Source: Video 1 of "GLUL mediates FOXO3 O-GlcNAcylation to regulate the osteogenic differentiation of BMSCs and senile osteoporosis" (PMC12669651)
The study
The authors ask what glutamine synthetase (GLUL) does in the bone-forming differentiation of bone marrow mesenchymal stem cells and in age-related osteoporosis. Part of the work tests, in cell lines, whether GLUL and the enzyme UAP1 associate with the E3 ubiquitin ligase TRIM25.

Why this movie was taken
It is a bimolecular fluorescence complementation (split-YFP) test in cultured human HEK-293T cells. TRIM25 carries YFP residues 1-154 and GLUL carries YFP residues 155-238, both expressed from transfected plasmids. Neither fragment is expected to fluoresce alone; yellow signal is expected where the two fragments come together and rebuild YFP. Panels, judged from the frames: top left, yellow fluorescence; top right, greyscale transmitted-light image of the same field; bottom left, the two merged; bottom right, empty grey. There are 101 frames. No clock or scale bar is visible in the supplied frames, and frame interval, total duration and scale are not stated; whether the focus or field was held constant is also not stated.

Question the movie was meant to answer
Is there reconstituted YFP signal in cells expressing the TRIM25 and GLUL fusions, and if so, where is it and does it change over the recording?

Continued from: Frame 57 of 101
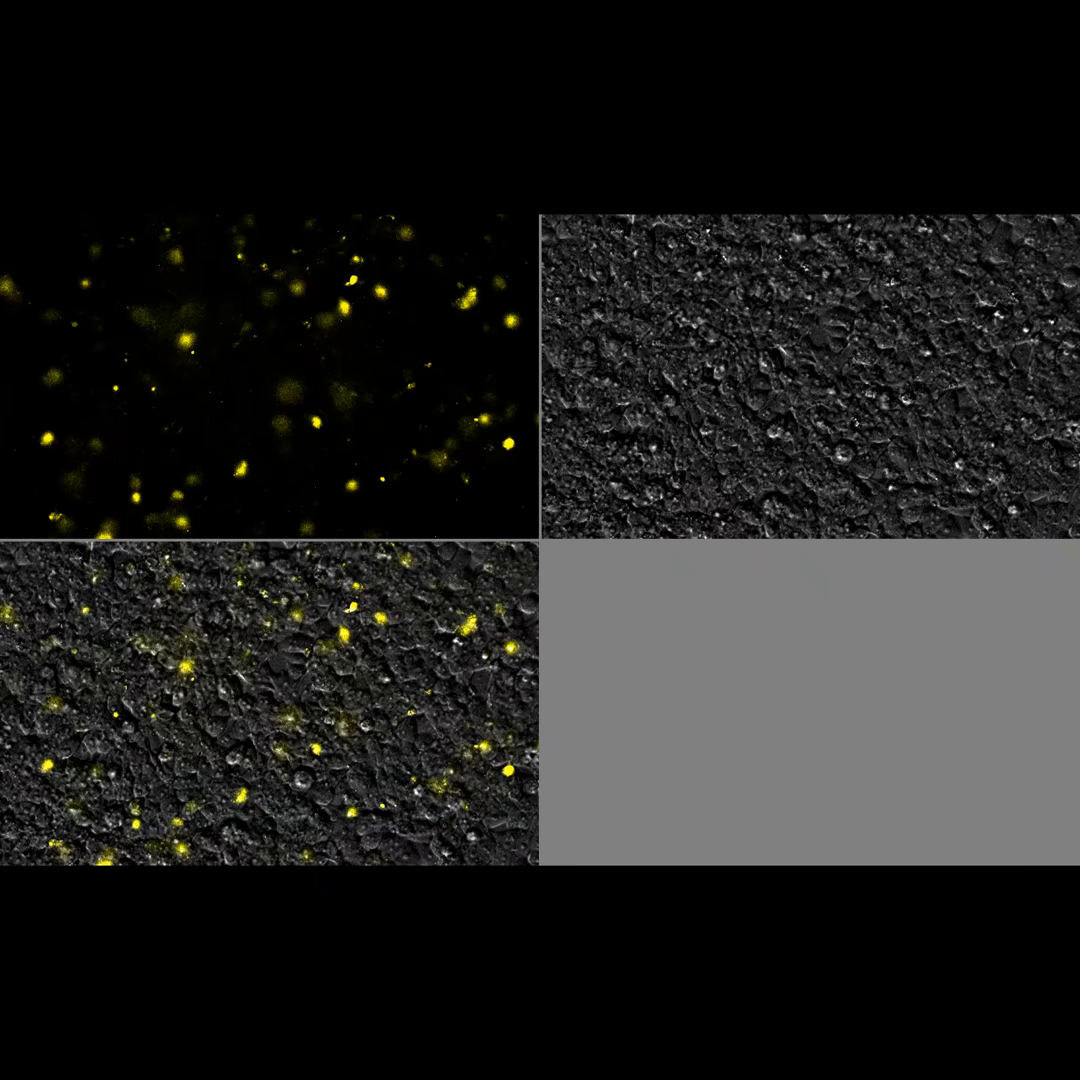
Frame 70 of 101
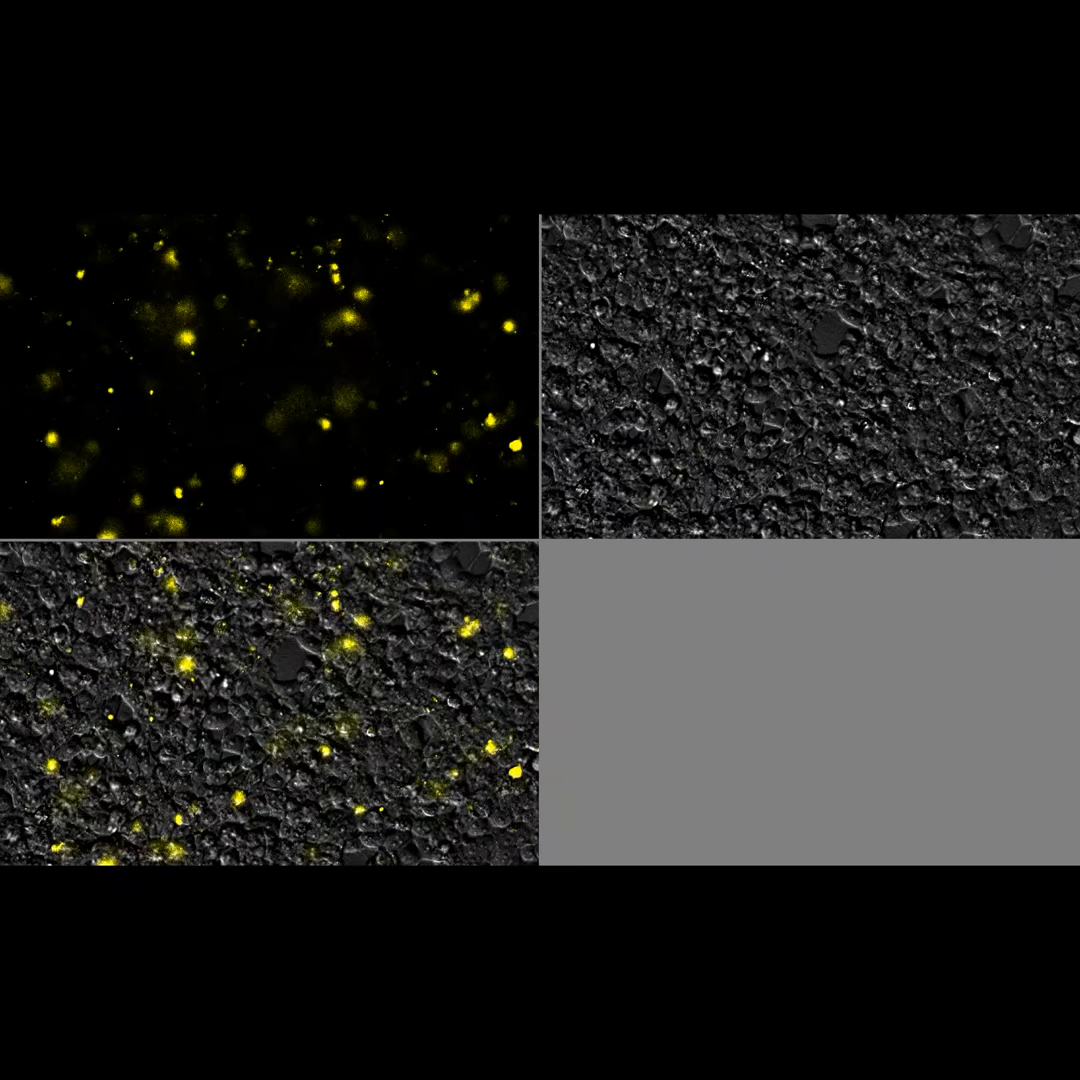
The HEK-293T layer is pulling apart locally, while the transfected cells move and reshape their existing signal. The smooth area above centre opens quickly early on into a sharp-edged, YFP-negative polygon and then persists; similar areas show along the upper and right margins. Cells probably contract and pack more tightly, exposing substrate, which fits the rounder cobblestones around them. Several sources above centre shift one way while many below go the other, so uneven cell movement adds to any stage drift.

A compact source beside the main gap gradually softens and widens until it merges with its faint neighbour, probably through spreading, overlap or a height change. The elongated body above it resolves into small stacked bodies, suggesting fragmentation or separating cells. A right-side source grows brighter, and a lower-left one condenses, while two central patches blur into one faint patch. Local brightening could include new TRIM25–GLUL complementation, but I see no general recruitment of the dark majority.

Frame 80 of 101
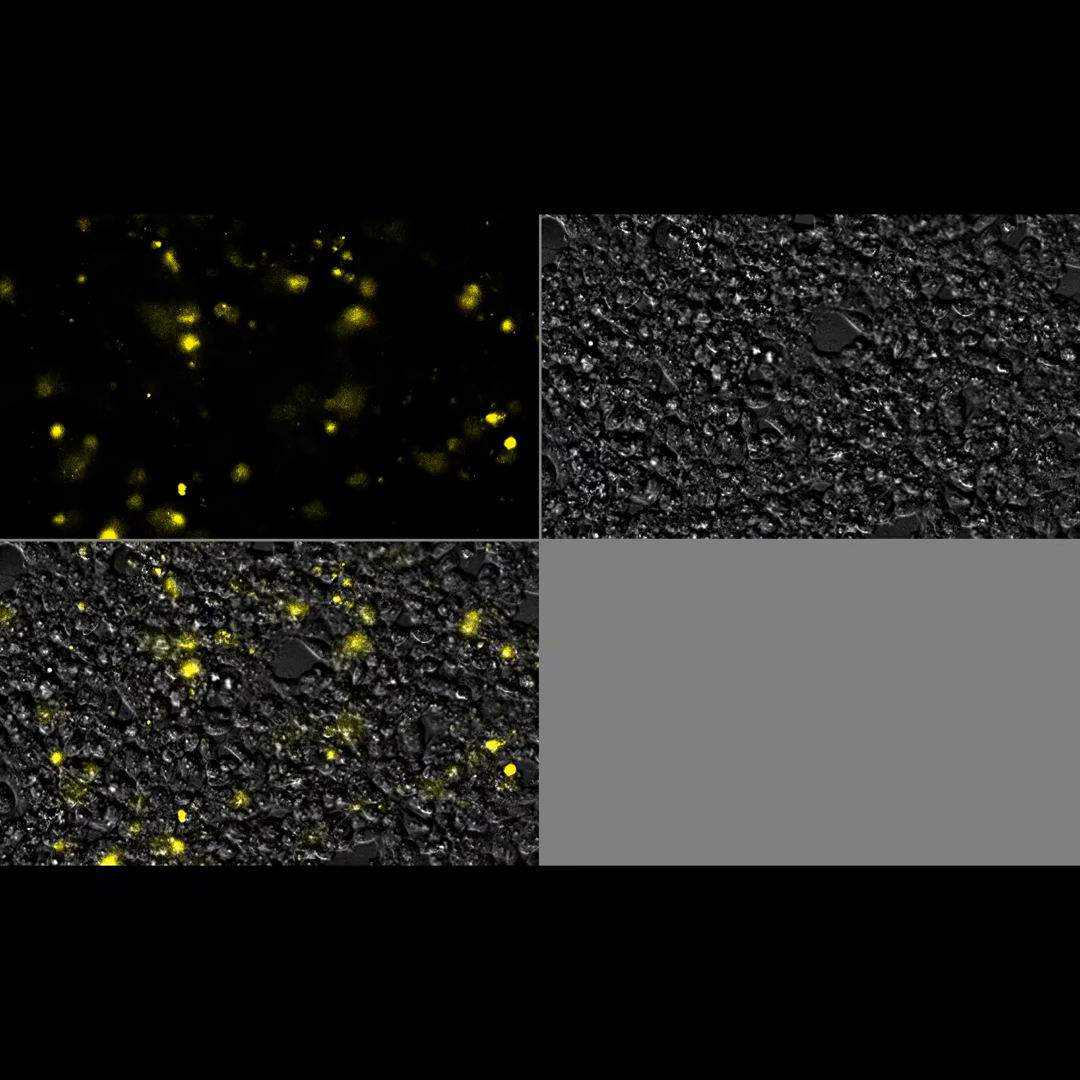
The HEK-293T layer stays contracted and becomes more granular, while the signal again redistributes among cells that already fluoresce. The main gap persists with a smoother, more pointed outline, and others open or widen along the upper-left and lower margins, whereas a small one left of centre narrows. Cells are probably pulling together unevenly. The coarser texture and the bright refractile bodies beside the main gap could mean rounding, stress or dying cells, or a shift in focus.

Above centre, a faint patch condenses gradually into a bright source, and a dim one to its left sharpens into a cluster of small spots around a darker middle. That pattern suggests vesicles, aggregates or fragmentation, with new TRIM25–GLUL complementation possible but undemonstrated. Meanwhile the source right of the gap broadens, and two lower-centre bodies steadily fade. Because an intense body close to them holds its signal, uniform bleaching alone cannot explain the losses; height changes, dispersal or turnover could. The dark majority still shows no clear recruitment.

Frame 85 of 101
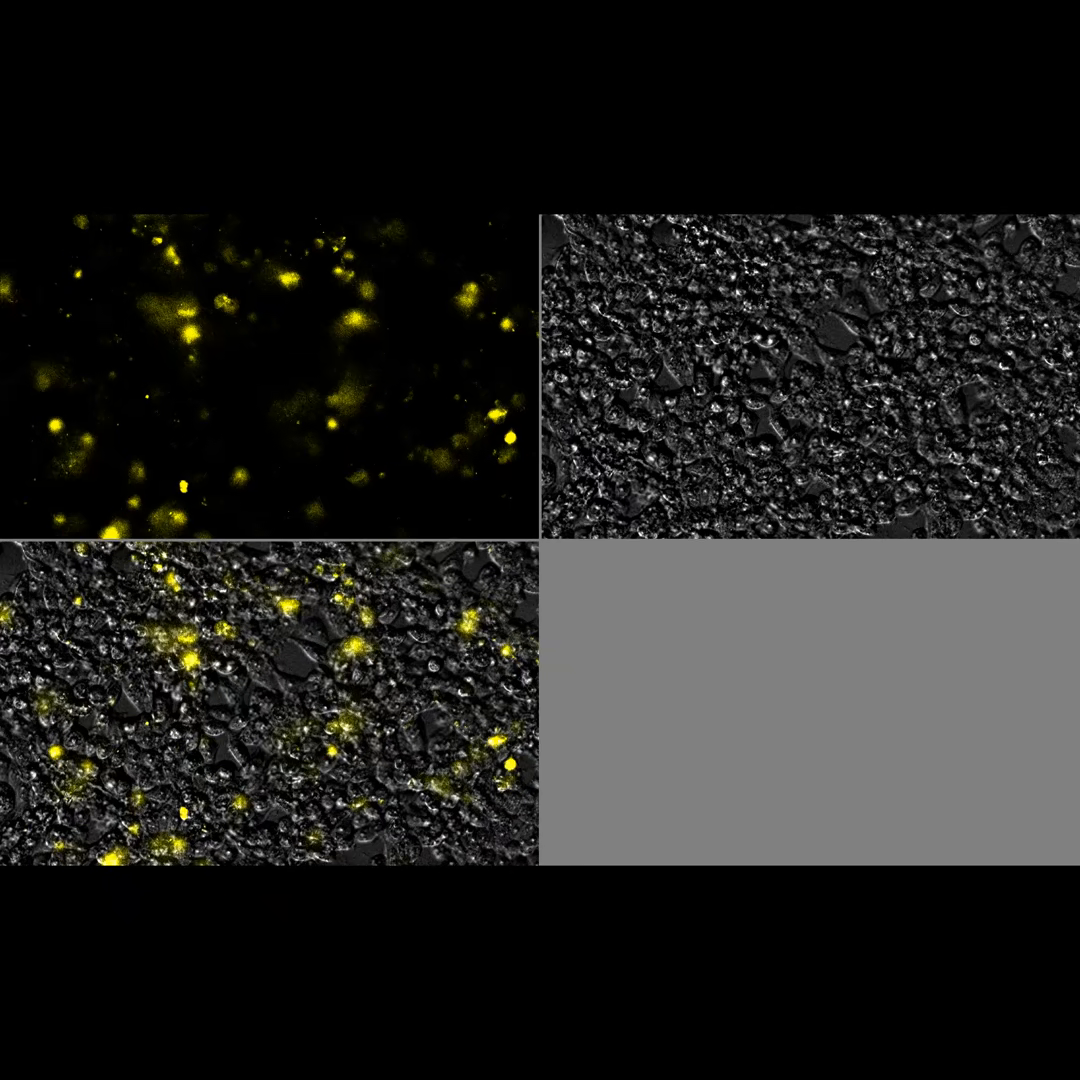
The HEK-293T layer is breaking up more widely, and the TRIM25–GLUL signal now rises with it. Alongside the main gap, several small, flat-floored, angular gaps become clear in the centre, one more appears just above the main gap, and the gap left of centre that had narrowed widens again. Cells probably contract and pull their neighbours apart, so gap size reflects a shifting balance of tension and spreading. Detachment from stress or overcrowding could do the same. The refractile bodies left of the main gap turn rounder and smaller but remain, fitting rounded or dying cells that are still attached.

Summed fluorescence and fluorescent area both grow by about a quarter in these few frames. More than half of the sources that can be followed brighten and few dim; faint sources and the haze around the upper-left group gain most, while the most intense bodies hardly change, perhaps because they are near display saturation. Most of the gain lies in or beside cells that already fluoresce, and the gaps stay YFP-negative, so the haze belongs to cells rather than a general background. New complementation, cells piling up and more out-of-focus light could each contribute. The TRIM25–UAP1 recording brightens over the same frames, which makes a GLUL-specific cause less likely. The spotted cluster around a darker middle persists, favouring a lasting structure over flicker.

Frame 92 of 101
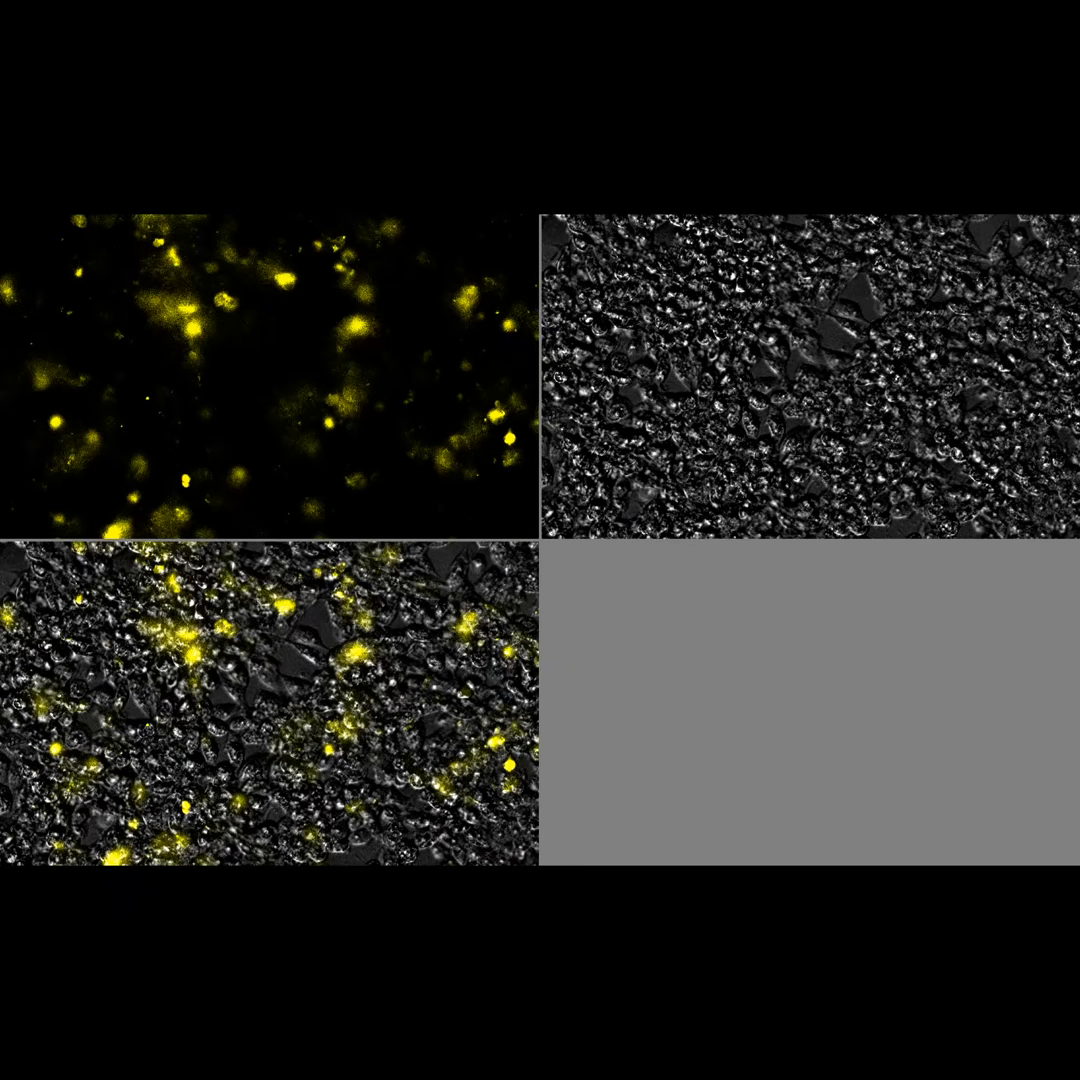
The HEK-293T layer keeps tearing open at its weak points while the YFP signal in and around transfected cells continues to climb. The small gap just above the main one widens quickly in the first half into a large angular opening, leaving a thin bridge of cells or cell processes between the two. Small gaps also show at the left and lower left, while the one right of centre becomes narrower and less distinct. Contraction probably pulls open some junctions as cells spread or shift back over others, though detachment could contribute.

Summed fluorescence and area each grow by about a third. Haze thickens and joins sources in the upper-left group, and patches at the upper edge and right of the main gap strengthen; compact bodies such as the intense lower one barely change. Much of the gain again sits beside existing sources, with faint sources gaining most, so accumulation, piling of positive cells or scattered light fits better than recruitment of distant dark cells. A sudden step of more than a tenth between the last two frames also occurs at that frame in the TRIM25–UAP1 recording, so part of the rise is probably shared, through focus, illumination or culture conditions.

A source left of the growing gap shifts away from it, and the one to its right moves downward, consistent with neighbours being dragged as the layer retracts. The spotted cluster persists and brightens.

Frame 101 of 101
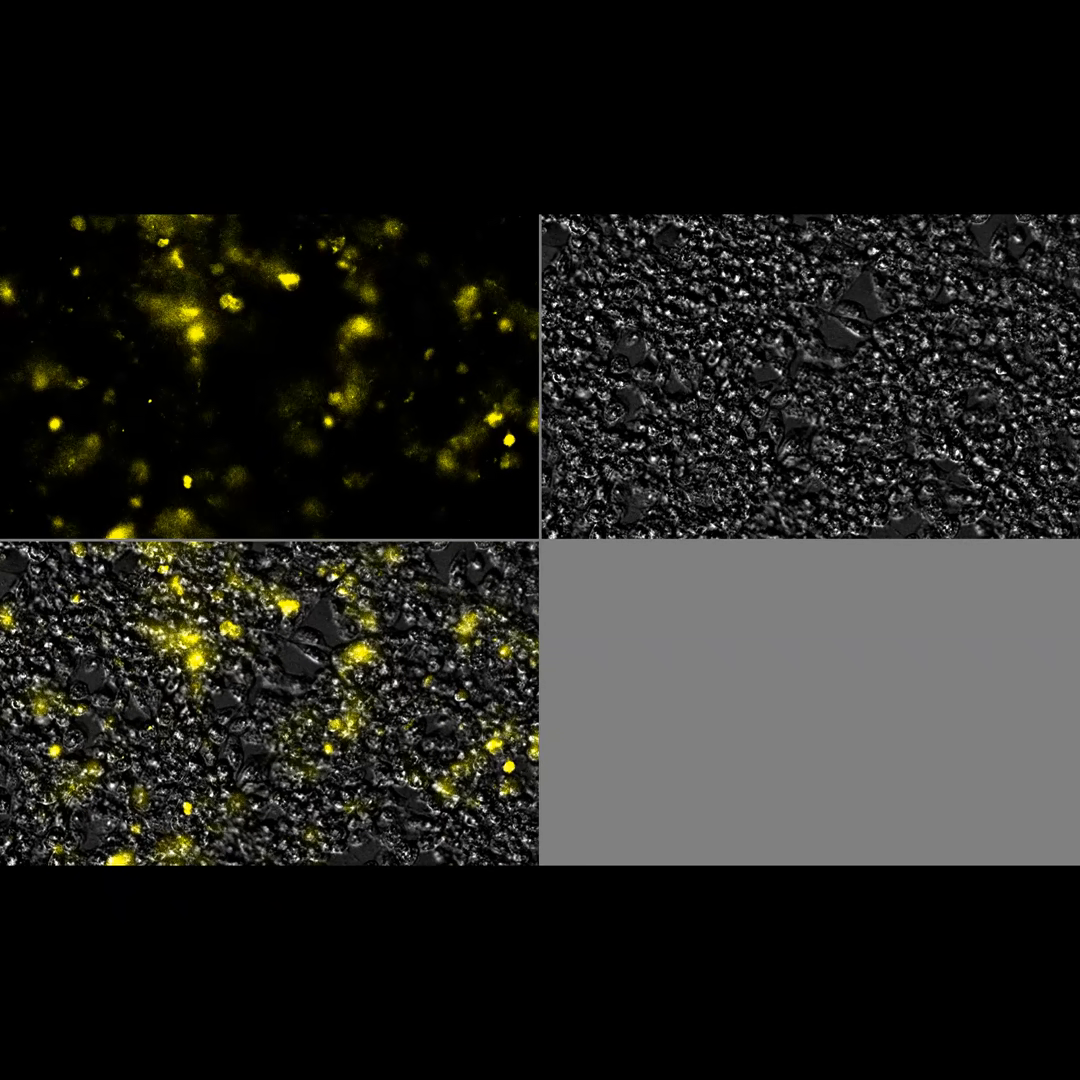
The HEK-293T layer stops tearing as widely and settles into a patchwork of gaps, some shrinking while others persist, as YFP haze keeps spreading around the transfected cells. The two main gaps remain separated by a thin bridge, probably cell processes or retraction fibres. Small gaps below them and at the left narrow, while one farther upper left becomes clearer, so local tension and spreading still compete. Rounded outlines in the lower layer give way to finer granularity, which could mean respreading, stress or a focus change.

Summed fluorescence rises by another fifth and its area by about a quarter. The gain is mainly diffuse, along the upper edge, around the upper-left group and right of the main gaps, while the compact bright bodies change little. The spotted cluster becomes brighter and more lobed, a lower-centre patch fades, and the intense lower body persists. Newly assembled complexes could add to the haze, but piled cells, scattered light or autofluorescence from stressed cells could too. The TRIM25–UAP1 recording also keeps gaining diffuse signal, so the rise does not separate GLUL from another TRIM25 partner.

The recording ends with YFP-range signal well above its start, still in a patchy minority of the layer and absent from the gaps. This is compatible with TRIM25–GLUL proximity, but without non-interacting controls it cannot establish specificity, direct binding or ubiquitination.

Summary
In HEK-293T cells carrying both constructs, TRIM25–GLUL proximity can let the YFP halves fold together. In other work that reassembly is slow and essentially irreversible (PMC6597557), so signal accumulates and reports dissociation poorly. No clock is shown, so times are frames.

A scattered minority of cells or bodies is already fluorescent at frame 1, probably reflecting uneven plasmid uptake. Summed signal rises about 70% by frame 13, falls back to about a third above its start by frame 31, and stays level to frame 57 while sources move, condense, soften or fade individually. Rounding, height changes and aggregation probably explain much of this.

From frames 57 to 70 the layer coarsens and opens a persistent YFP-negative gap, and from 80 to 101 angular gaps multiply. Over those last frames summed signal nearly doubles and fluorescent area doubles, mostly as haze in and around cells that already fluoresce. The gaps stay dark, so this is not a general background. New complementation, piling of positive cells and out-of-focus light could all contribute.

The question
The movie answers partly. YFP-channel signal is present from frame 1 and persists to frame 101 in a minority of the layer, as diffuse cell-sized patches and compact bodies. The merge places it within or over the layer, but its resolution does not securely separate cytoplasm, nucleus and membranes.

The signal does change: an early rise and partial loss, a plateau, then a late increase to about three times its starting level. Whether this reflects more TRIM25–GLUL complex is unclear. The paper's TRIM25–UAP1 recording follows nearly the same time course, including a dip at frame 63 and a step between 91 and 92, so much of the change probably has a cause both share, such as expression, culture state, focus or illumination. That recording tests another candidate partner and is not a negative control. Without single-fragment or non-interacting controls, the movie is compatible with proximity but cannot prove specific or direct binding, or ubiquitination.

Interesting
1. The layer contracts and tears from about frame 57 onward, and the TRIM25–UAP1 culture does so too. This could mean overcrowding, nutrient loss, phototoxicity or transfection toxicity; GLUL itself is an unlikely cause. I am confident of the gaps, not the cause. Compare untransfected and unilluminated wells, with a viability dye and myosin inhibition.

2. Signal broadens as the layer deteriorates. In other work, low glutamine stabilises GLUL, so nutrient depletion could raise complex abundance; but the UAP1 pairing broadens equally, which favours a shared cause such as rising expression, piling cells, scattered light or autofluorescence. The broadening is clear, any GLUL-specific mechanism speculative. Replenish medium or glutamine, image z-stacks with a co-expressed reference protein, and blot both fusions.

3. Some signal is compact, and a spotted cluster around a darker middle persists from frame 80 to 101. In HeLa cells TRIM25 forms puncta under several stresses, but these met G3BP1 granules only after RNA virus or double-stranded RNA (PMC11096359). GLUL oligomerises, so condensates are possible; overexpression aggregates or dying cells are at least as likely. Confidence is low. Test at high resolution with G3BP1, nuclear and death markers, at near-endogenous expression.

